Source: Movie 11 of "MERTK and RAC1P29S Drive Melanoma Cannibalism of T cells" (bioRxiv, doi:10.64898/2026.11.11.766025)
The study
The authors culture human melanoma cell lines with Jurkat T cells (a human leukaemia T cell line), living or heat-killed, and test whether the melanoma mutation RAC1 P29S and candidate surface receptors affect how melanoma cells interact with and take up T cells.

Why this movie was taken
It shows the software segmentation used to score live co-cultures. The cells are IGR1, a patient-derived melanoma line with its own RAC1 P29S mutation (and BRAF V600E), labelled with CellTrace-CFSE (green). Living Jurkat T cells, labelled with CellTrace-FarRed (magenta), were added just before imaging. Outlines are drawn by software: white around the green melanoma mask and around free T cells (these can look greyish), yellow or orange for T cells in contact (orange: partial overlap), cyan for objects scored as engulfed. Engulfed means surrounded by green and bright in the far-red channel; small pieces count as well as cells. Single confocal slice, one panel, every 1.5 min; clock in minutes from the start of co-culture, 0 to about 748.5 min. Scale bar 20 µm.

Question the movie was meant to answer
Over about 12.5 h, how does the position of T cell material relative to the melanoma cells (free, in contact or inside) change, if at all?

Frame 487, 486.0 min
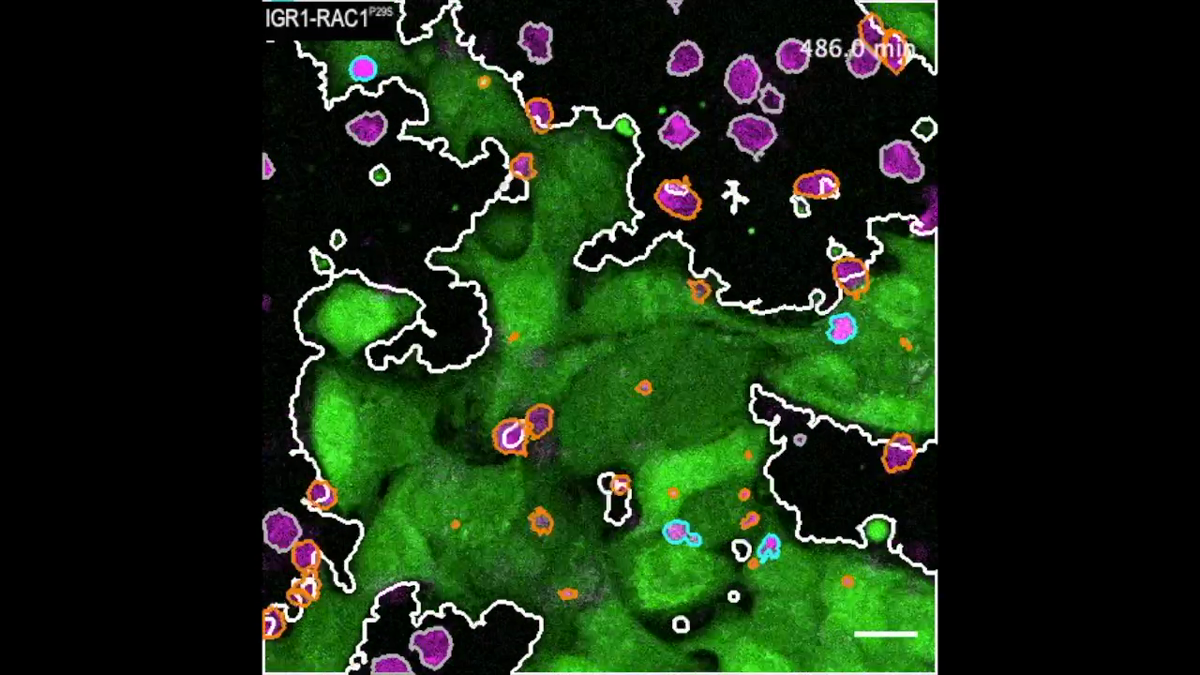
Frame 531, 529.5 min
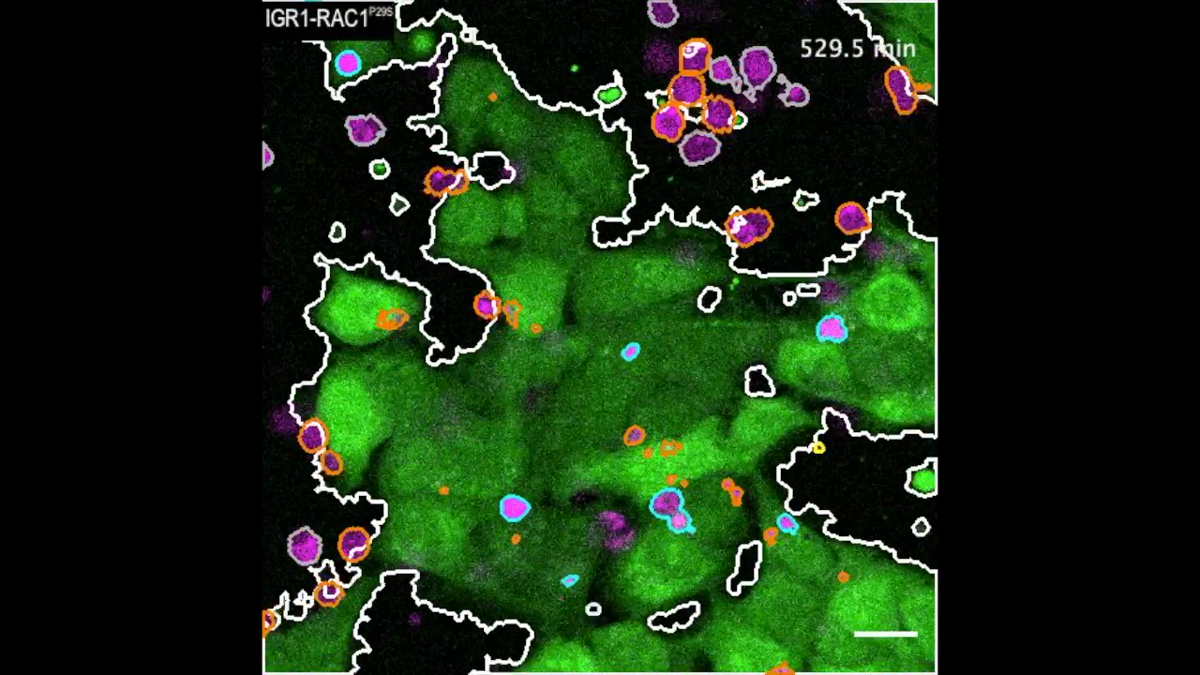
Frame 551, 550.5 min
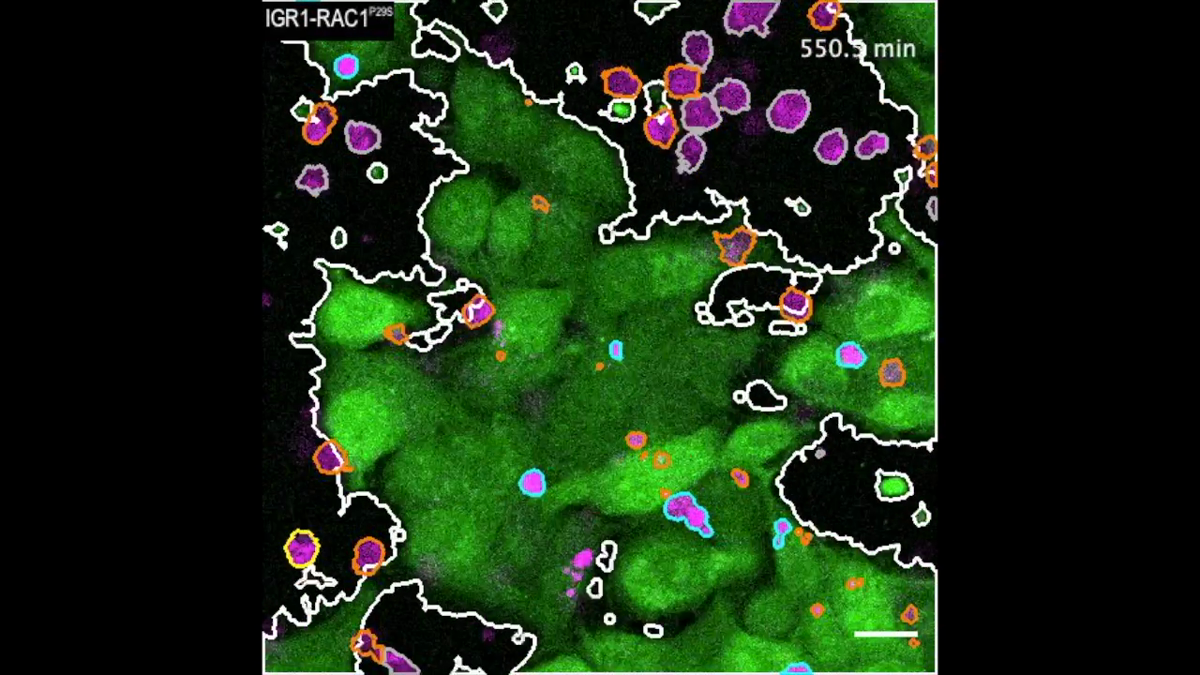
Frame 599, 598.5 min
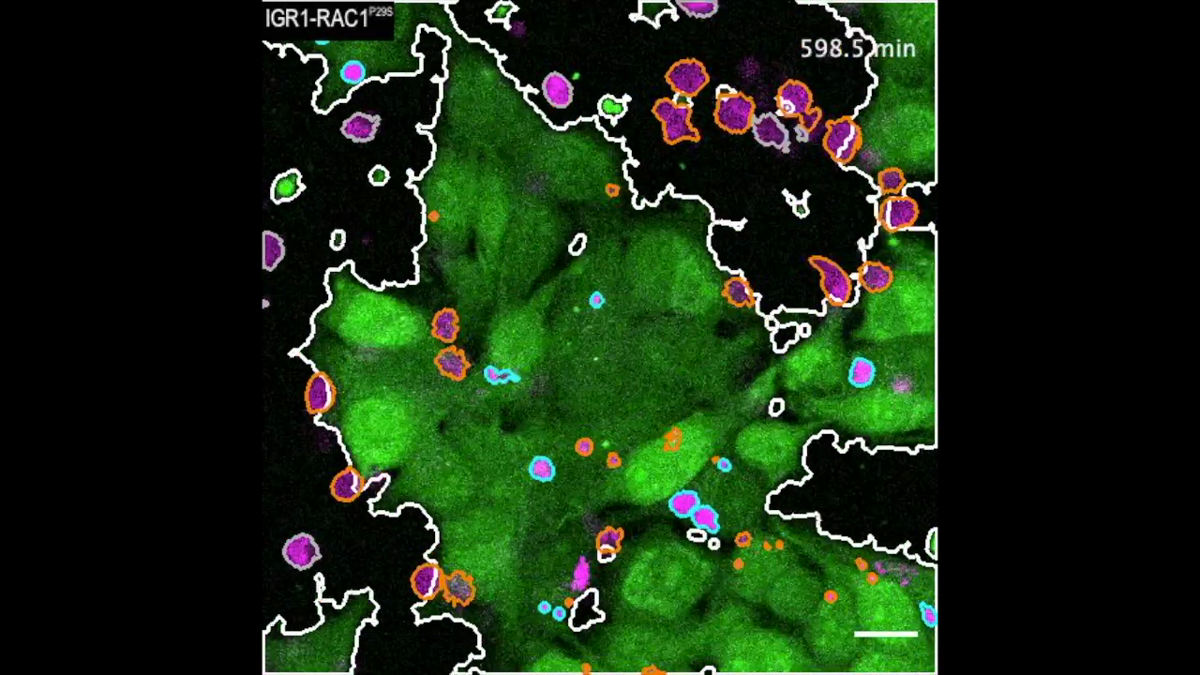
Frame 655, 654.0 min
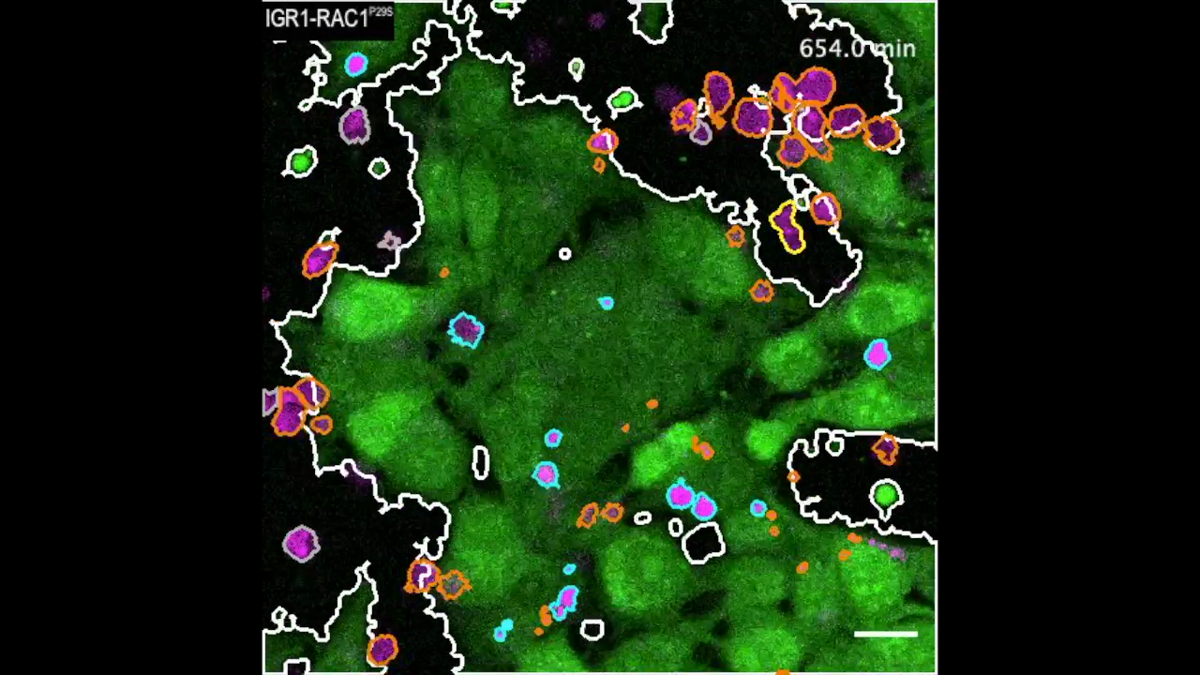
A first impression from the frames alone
A body moving at T cell crawling speed brightens, nearly stops and stays inside the melanoma to the end: possible active entry followed by arrest. The notes record a dim FarRed body travelling about 13 µm from 474 to 486 min, close to T cell crawling speed. It brightens, scores as engulfed by 487.5 min, slows sharply and then stays smooth and CFSE-ringed. A body at about that place keeps its score in nearly every sampled frame to the end. No melanoma cup is seen. If the track is one object, the T cell may have moved in by itself (emperipolesis-like) and then stopped or died, which is a different route from RAC1-driven wrapping. A crawling T cell that rises into the slice and becomes trapped could look the same.

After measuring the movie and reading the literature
T cell body enters view, then stops
In one event, a faint patch of T cell dye drifted about 14 µm across a melanoma sheet in 12 minutes and was followed, between two frames, by a very bright body that soon stopped and stayed to the end; a dense T cell body moving into the single imaged slice is the likelier reading, and a living T cell crawling in by itself is not shown.

The tests that would decide this case cannot be run on these data: there is no z-stack, membrane dye, death reporter or brightfield for this field. What follows concerns one event in one movie.

The first reader saw a dim far-red body cross a sheet of RAC1 P29S melanoma cells at T cell speed, brighten, stop and stay, and suggested that a living T cell had entered by itself. The motion is real. A faint patch moved 13.9 µm in 12 min, and a bright body then appeared within 8 px of its last position, a match with a chance probability of 0.027. One object is likely, but not proved. The body made one more 5.9 µm jump and nearly stopped. A body is found there in every sampled frame to the end, shrinking and later lying beside ragged pieces.

The brightening is a step. On a measure that ignores the drawn outlines, signal rose about five-fold between 486 and 487.5 min. A hole in the melanoma dye appeared in the same frame and was absent under the moving patch. At first sight the body was already brighter than nine in ten free T cell detections. The simplest reading is that a dense T cell body, probably dying or dead, moved into the single imaged slice. I put this at 0.60.

Several results weaken it. The body's size is within the range of free T cells. The late jump is fast for passive cargo. In another event, near frame 67, a more ordinary T cell profile is seen at the edge shortly before a compact bright body inside, so condensation could be fast and uptake of a living cell is possible. What moved this body is untested, and 'inside one cell' cannot be told from 'between cells' because the mask merges melanoma cells.

By eye, 3 of 4 other arrivals viewed in this movie also came up through a dim patch over one to three frames; the fourth was only a change of score. In a second P29S movie only 1 of 6 inspected tracks appeared abruptly, at the image edge. The matched WT movie gave none, without correction for melanoma area.

The paper already reports uptake of living, dying and dead T cells by this line, with similar bright bodies in Fig S2, and discusses targets that sink in without a cup. What is left is the earlier track of a single body. Active T cell entry followed by arrest is not supported, and not excluded.

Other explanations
1) A living T cell crawls in and then arrests or dies (first reader). For: net 1.2 µm/min, bursts of 4 µm/min, sharp stop; the frame 67 event leaves fast condensation possible. Against: no ordinary T cell profile is seen in the slice at this place before the bright body; no green cavity around the dim patch; no T cell shape resolved. 0.13.
2) A living T cell out of plane is captured by a melanoma protrusion and drawn in. For: the paper describes cups that internalise within minutes; the frame 67 event. Against: no cup in this slice. 0.15.
3) Two objects: a passing dim T cell edge and another body rising into the slice. For: the patch shows no gradual brightening and dim peaks are common (46.8 per frame). Against: chance of the last link 0.027. 0.09.
4) Whole-field focus drift or display scaling. Against: neighbours do not brighten together; frame differences even. 0.03.
A gap between stacked melanoma cells, as opposed to the inside of one, is compatible with all of these because the green mask does not separate cells (Methods).

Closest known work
Nearest opened: the source preprint 10.64898/2026.11.11.766025 (opened in passages) reports uptake of living, dying and dead T cells by the same P29S line. Left as new here: only the track of one body before it is scored.
PMC3824662 (opened in passages): immune killer cells enter tumour cells and die there, with time-lapse; differs in cell types and in showing entry of live cells, which is not shown here.
PMC7057271 (abstract only): hepatocytes engulf living CD4 T cells with lamellipodia or blebs.
PMC6494422 (abstract only): neutrophil-megakaryocyte emperipolesis active on both sides.
Lugini et al. 2006, cannibalism of live lymphocytes by metastatic melanoma (cited by the paper; not found by search; not opened).

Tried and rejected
Object tracking in a check was captured by white outlines at frames 475-483, so those values are not used. Blue disc sums include cyan outlines once a body is scored; they made the frame 435 object look like an arrival when the picture shows no real brightening. Local green phase correlation, meant to test whether sheet flow carried the patch, gave unstable shifts and was dropped, so carriage by the sheet is untested. Brightfield check of this event impossible: Movie 6 is another field. The Movie 6 census mostly re-detected bodies already visible (5 of 6 inspected). Comparison with heat-killed T cells was not made.

